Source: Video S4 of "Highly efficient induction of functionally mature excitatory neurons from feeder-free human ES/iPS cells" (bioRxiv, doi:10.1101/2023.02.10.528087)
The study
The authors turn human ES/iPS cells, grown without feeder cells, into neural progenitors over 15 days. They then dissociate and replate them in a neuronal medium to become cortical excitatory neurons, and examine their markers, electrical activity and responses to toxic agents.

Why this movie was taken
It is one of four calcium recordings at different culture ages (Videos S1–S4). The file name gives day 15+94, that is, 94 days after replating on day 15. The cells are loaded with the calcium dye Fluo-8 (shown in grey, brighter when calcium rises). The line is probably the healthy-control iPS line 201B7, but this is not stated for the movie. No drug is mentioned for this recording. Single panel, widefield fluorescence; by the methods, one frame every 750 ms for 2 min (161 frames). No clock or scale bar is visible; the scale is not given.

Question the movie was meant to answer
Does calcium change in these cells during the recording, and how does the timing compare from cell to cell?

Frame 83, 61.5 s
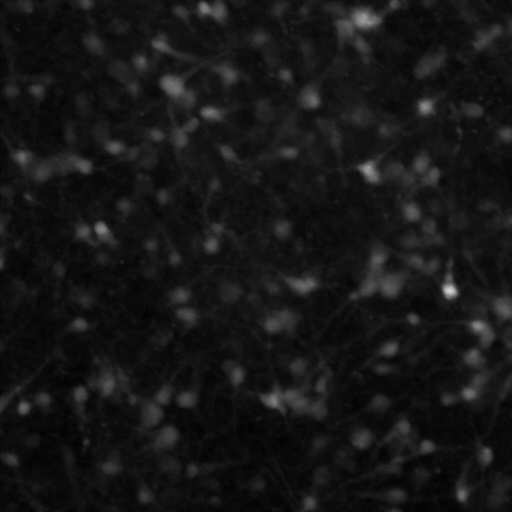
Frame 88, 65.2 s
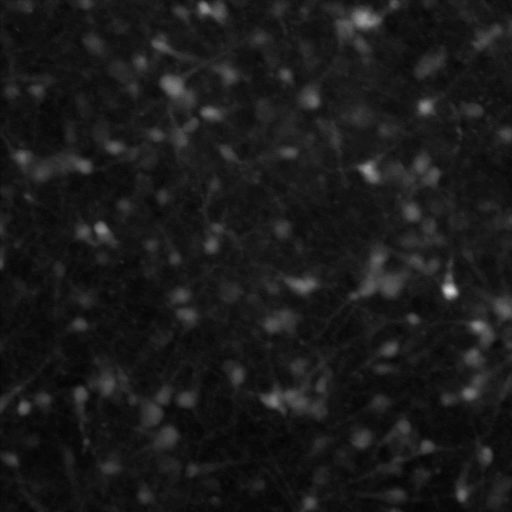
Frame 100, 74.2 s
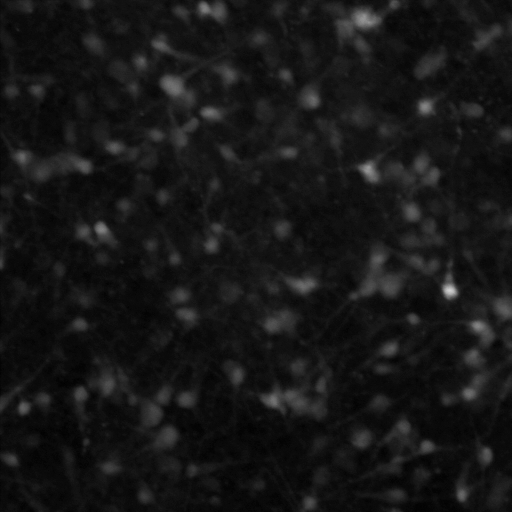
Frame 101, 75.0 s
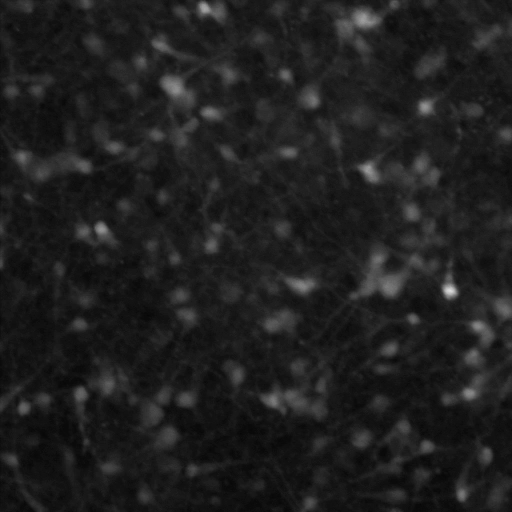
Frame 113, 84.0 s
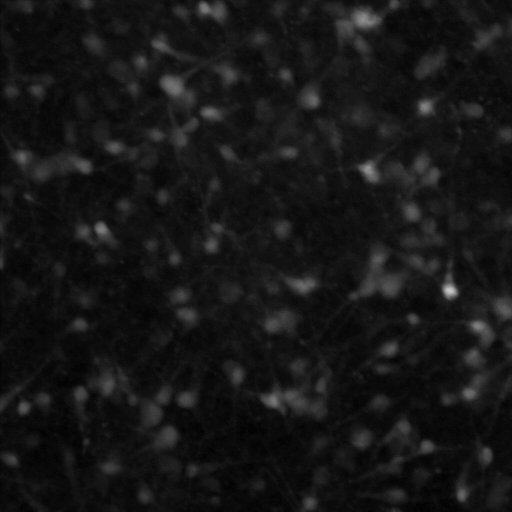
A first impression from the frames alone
Burst strength regrows over several cycles while burst spacing stays nearly fixed. Seen: after the long burst, the fifth burst reaches only about 40% of the mesh rise of the first three. Later bursts grow and level off near the original size by about the tenth. Onsets meanwhile stay about 8-10.5 s apart. Inference: ignition and strength appear to be set by separate processes, with a fast recovery (a few seconds) allowing the next burst and a slower one (tens of seconds) setting its size. Reserve-vesicle refilling, slow sodium-channel recovery, a sodium-pump current, adenosine or a pH change could be the slow variable. The network would then carry a memory of one large event across several later bursts.

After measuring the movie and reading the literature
Network bursts shrink after one long burst, recover
In one dish of human stem-cell-derived neurons, a single unusually long shared burst was followed, after a pause about twice the usual interval, by a burst of about half the normal strength, and the strength climbed back over about a minute while bursts came at an almost regular pace.

The cause is untested: this is one spontaneous long burst in one dish, with no repeat and no drug. Two separate recovery processes, the first reader's main inference, are not needed to fit the data.

These human cortical neurons, 94 days after replating, fire together. Three brief synchronous calcium bursts of nearly equal size come 8-9 s apart. A fourth rises for about five frames and carries about five times the normal input. The next is weak, and strength returns step by step.

That observation holds. Peaks in the neurite mesh fall to 0.40 of normal, then level off at 0.8-0.9. With 80 ms exposures every 750 ms single peaks are unreliable; summed input after removing the dye's decay runs 0.50, 0.63, 0.67, 0.80, 0.90, 1.07, 0.99, the same in 9 of 9 analysis choices. All 64 field blocks and 158 of 167 soma regions were below 0.7 at the first burst after. With local background removed, 75 of 88 somata were below 0.7 but only 45 of 88 climbed in order, with a dip at frame 125. Thus the drop is general; a smooth climb is shown for the mesh, less so for single somata. Drift, bleaching, baseline and decay do not explain it.

The timing claim needs correction. The first gap is 18.75 s, about twice normal, and later intervals average 9.6 s against 8.5 s (p=0.07). Ignition was probably affected too.

What is disfavoured is a single depression variable with ignition at a fixed level: the longest pause precedes the smallest burst, whereas that scheme links longer pauses to longer bursts (PMC5649201). But one slow variable with free ignition times fits (rms 0.066, or 0.060 with a nonlinear readout). The apparent 24 s recovery is therefore not a refilling time.

The likeliest cause is activity-dependent depression of recurrent excitation. CNQX removes synchrony in 15+36 cultures, and in hippocampal microcultures long evoked bursts shorten the next at 5 s, not beyond 35 s (PMC4446271). Intrinsic fatigue remains open; comparing cells gave inconsistent signs. Growing events after a strong first one are also described in human iPSC networks (PMC11589196).

The other three movies contain no long burst. The paper reports only synchrony; Figure 2A shows another age, and Supplementary Figure 4 was not available. What is new is one measured human example of a known kind of recovery. Evoking long bursts repeatedly, with faster imaging, would decide it.

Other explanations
1. Slow cell-intrinsic fatigue (sodium-pump current, slow potassium current, slow sodium inactivation), about 20%: predicts the long gap and longer intervals, both seen. The per-cell test was inconclusive, so nothing here excludes it, and it may act together with synaptic depression.
2. Adenosine, pH, potassium, presynaptic inhibition or GABA, about 10%: field-wide uniformity fits; untested.
3. Spontaneous drift, long burst coincidental, about 10%: n=1; but three pre-bursts vary by about 3-5% and the drop comes straight after the long burst.
4. Sampling phase, about 1% as full cause: limited to about a third of a peak; trend unchanged in 9 of 9 summed versions. It explains part of the peak scatter.
5. Saturation, bleaching, focus or changed calcium clearance, about 3%: baseline, drift, decay and final recovery argue against.
(About 9% left for causes not listed. The 65% for activity-dependent depression is the sum of depletion, about 40%, and part of rivals 1 and 2 where these act on recurrent drive.)

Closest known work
Nearest: PMC4446271 (opened, passages): a seconds-long evoked network burst shortens the next at 5 s, not beyond 35 s; depression model. Same: long burst, weakened next burst, recovery in tens of seconds. Differs: rat hippocampal islands, evoked pairs, duration. Left as new: a spontaneous step-by-step return over 7 bursts in human cortical neurons, seen once.
PMC11589196 (opened, passages): in human iPSC networks, later fragments of a burst grow as depression recovers while intervals lengthen; it also describes superbursts with a strong first event, a sharp drop, then growth. Very similar shape. Differs: within one burst, fast depression.
PMC3795681 (opened, passages): rat cortical cultures with inhibition blocked; facilitation plus fast and slow fatigue explain burst timing; later bursts in a series are weaker. Differs: slow fatigue sets intervals.
PMC4837393 (opened, passages): sizes of consecutive avalanches and quiet times are linked; cites CA3 work where size follows the preceding interval through glutamate exhaustion. Differs: slices, shorter times.
PMC5649201 (opened, passages): one slow depression variable gives a positive link of prior interval to episode duration, lost when noise triggers episodes.
PMC5802926 (opened, nothing relevant in the matches). PMC6762295 could not be opened. PMC11591196 was a wrong id, unrelated paper.

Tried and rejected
Sampling phase as the cause (trend kept in 9 of 9 summed versions). Loss of active cells: the fall from 0.53 to 0.27 active and 20% 'silent' at frame 74 shrank to 4% near silent after tail correction. Changed calcium clearance. Size following the preceding interval (rho -0.56, p=0.12, wrong sign). Per-cell use dependence: -0.52 at frame 74 (local) and -0.35 (raw) with plain baselines, 0.03 (raw) and 0.09 (local) with tail correction; -0.18 (p=0.02) raw and -0.25 (p=0.02) local at 101; +0.31 (p<0.001) at 138 and +0.15 (p=0.05) at 151: inconsistent, so I withdrew my earlier use of it against intrinsic fatigue. Need for two variables: not upheld. A check's first simulation (fixed 22 s constant) fitted poorly (rms 0.13 or more), which was the fixed constant; freeing it fits.

